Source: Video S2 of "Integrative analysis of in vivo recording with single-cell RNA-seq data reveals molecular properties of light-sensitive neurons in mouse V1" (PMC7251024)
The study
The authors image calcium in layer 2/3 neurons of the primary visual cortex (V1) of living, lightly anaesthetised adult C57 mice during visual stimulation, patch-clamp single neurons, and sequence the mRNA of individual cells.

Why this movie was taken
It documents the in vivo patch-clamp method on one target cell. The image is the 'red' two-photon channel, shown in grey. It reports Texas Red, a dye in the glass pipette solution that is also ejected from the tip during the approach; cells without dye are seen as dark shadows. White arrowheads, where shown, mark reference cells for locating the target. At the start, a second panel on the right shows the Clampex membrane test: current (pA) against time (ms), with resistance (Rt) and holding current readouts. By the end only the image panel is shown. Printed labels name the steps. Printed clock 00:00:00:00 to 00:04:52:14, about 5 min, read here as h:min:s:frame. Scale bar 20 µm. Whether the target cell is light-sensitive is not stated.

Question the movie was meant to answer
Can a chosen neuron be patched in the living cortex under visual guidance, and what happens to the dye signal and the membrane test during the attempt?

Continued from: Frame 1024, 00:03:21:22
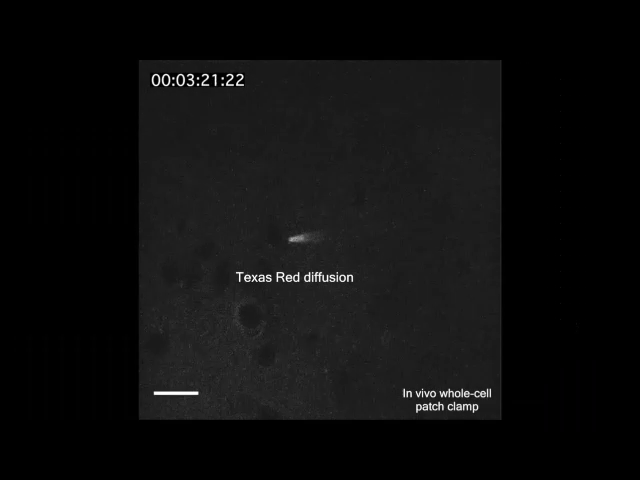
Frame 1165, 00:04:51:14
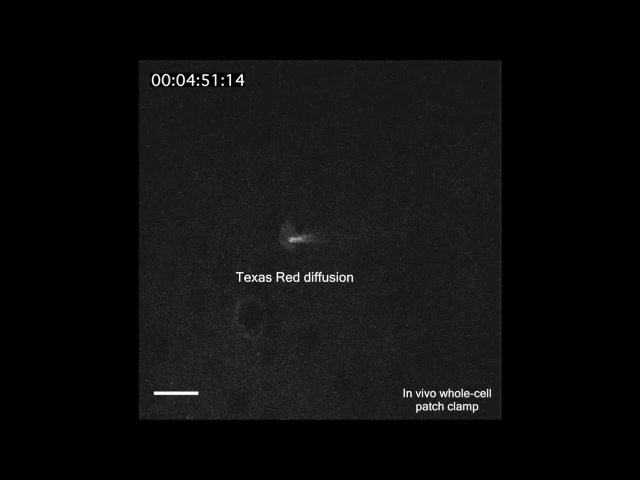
The target neuron has now visibly filled with Texas Red, giving the optical confirmation of break-in that earlier frames lacked. Its shadow has already disappeared into the background by about 30 s after rupture, when the soma has gained roughly a fifth of its final dye signal; a faint soma shape is visible by about 40 s, and by 70 s it is clearly labelled, at nearly two thirds of the final level. The signal climbs almost linearly, with no clear plateau by now, about 100 s after rupture. Such slow, steady gain fits diffusion through a narrow opening into a much larger cytoplasmic volume, and supports the earlier estimate of a minute or more.

The dye takes the shape of a soma, roughly 8 by 14 µm, exactly where the nearer shadow of the pair had been; its companion, almost touching it, stays dark. A leak outside the cell should instead spread as a halo, so the plasma membrane is probably retaining the dye. The soma stays dimmer than the tip, suggesting incomplete equilibration or loss into dendrites, though none are resolved. Neighbouring shadows lose some contrast without brightening, probably because residual extracellular dye clears; no other cell visibly fills. The filling shows access, but seal and health can no longer be checked electrically.

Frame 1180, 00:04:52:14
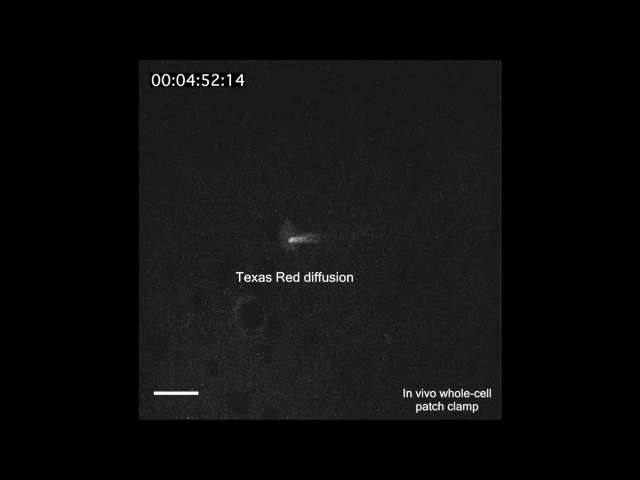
The target cell holds its Texas Red without visible gain or loss over this last second; small brightness differences are within frame-to-frame noise. At more than 100 s after rupture, the soma is still labelled but dimmer than the tip. One second is too short to tell whether dye entry now balances loss into dendrites; the steady climb before it suggests that filling is simply unfinished. No halo spreads around the soma, so its membrane probably still retains the dye. The companion cell and other neighbours remain as faint shadows, so some extracellular dye or background persists and the filling is specific to the target.

Overall, the movie shows that one chosen cell in living cortex can be taken from contact through a probable gigaohm seal to whole-cell access. Current reported the break-in within a fraction of a second; dye revealed it only over the following tens of seconds. Low leak and slow charging favour a neuron, but firing, light sensitivity and mRNA recovery are not tested here.

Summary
A neuron's lipid membrane normally excludes ions and Texas Red. Patching uses that barrier: bilayer adheres to glass, then is broken to join pipette and cytoplasm. Initially an open 11 MΩ tip advanced in steps and ejected dye in repeated clouds around dark cells; the last puff came at 0:42. By 0:50 the target's membrane was probably covering the tip (19.4 MΩ); by 1:07, with suction, resistance reached 108 MΩ. From 1:08 a −70 mV command exposed the remaining leak, about −600 pA. It shrank unevenly, slipping back to −529 pA at 1:38, reaching −273 pA at 2:11 and −96 pA at 2:54:16, then snapped to −44 pA in about a quarter of a second, implying a gigaohm seal. Around 3:09:22 charging transients appeared, showing that the patch had ruptured and the whole-cell membrane was being charged. Electrical noise, probably from the amplifier, obscured the cell at 3:16–3:17 and cleared by 3:18, leaving a test step about half its earlier size. The target's shadow vanished within about 30 s of rupture, and dye then climbed almost linearly to a clearly labelled soma by about 70 s and still at 4:52. No other cell visibly filled.

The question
The movie answers it clearly for this one cell: a chosen cell in living cortex was patched under visual guidance. Dye marked the approach, then stayed confined to the tip while the membrane sealed (1:07 to 3:09). The membrane test showed contact (0:50), a probable gigaohm seal (2:54 to 3:05) and break-in (3:09). Dye filling of the very cell under the tip, but not its touching neighbour (about 3:45 to 4:52), confirms access independently. The answer is partial on quality: printed resistance was erratic, holding voltage is inferred, access may have narrowed after break-in, and no trace is shown during dye filling, so the final seal and cell health are unknown. One attempt gives no success rate. Neuronal identity is likely but unproven; light sensitivity and mRNA recovery are untested.

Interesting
1. Sealing had distinct phases: fast capture under suction, about 105 s of slow tightening with one relapse near 1:38, then a final step within one test sweep. Slow bilayer creep followed by sudden adhesion could explain this; debris clearing or unseen pressure changes could too. Confidence in the phases is high, in the mechanism low. Record pressure and voltage continuously across many cells.

2. The target's charging with a time constant of about 3.4 ms, roughly 100 pF, total resistance near 165 MΩ and apparent zero-current potential near −79 mV suggest a polarised neuron with dendrites. Layer 2/3 pyramidal cells recorded in vivo average 106 ± 44 pF and rest near −70 mV (PMC5898699). Confidence is moderate, because offsets and compensation distort these values, and decay slowed to about 6 ms half a second later. Test with current-clamp firing, a z-stack after filling, and the cell's transcriptome.

3. One dark, roughly 10 µm profile about 40 µm from the tip shows only a partial bright crescent at first, but from about 1:00 a complete rim forms and is strongest near 3:05, as the surrounding dye dims. The rim could be dye trapped around a soma, dye taken up into cytoplasm around a dark nucleus, or a vessel wall. The related dye sulforhodamine 101 is actively taken up by astrocytes and also labels oligodendrocytes (PMC5328990), so glial uptake is a reasonable guess. The build-up is clear, though focus shifts may contribute; its identity is a guess. Test with a z-stack plus nuclear, glial and vascular labels, including a no-dye control.

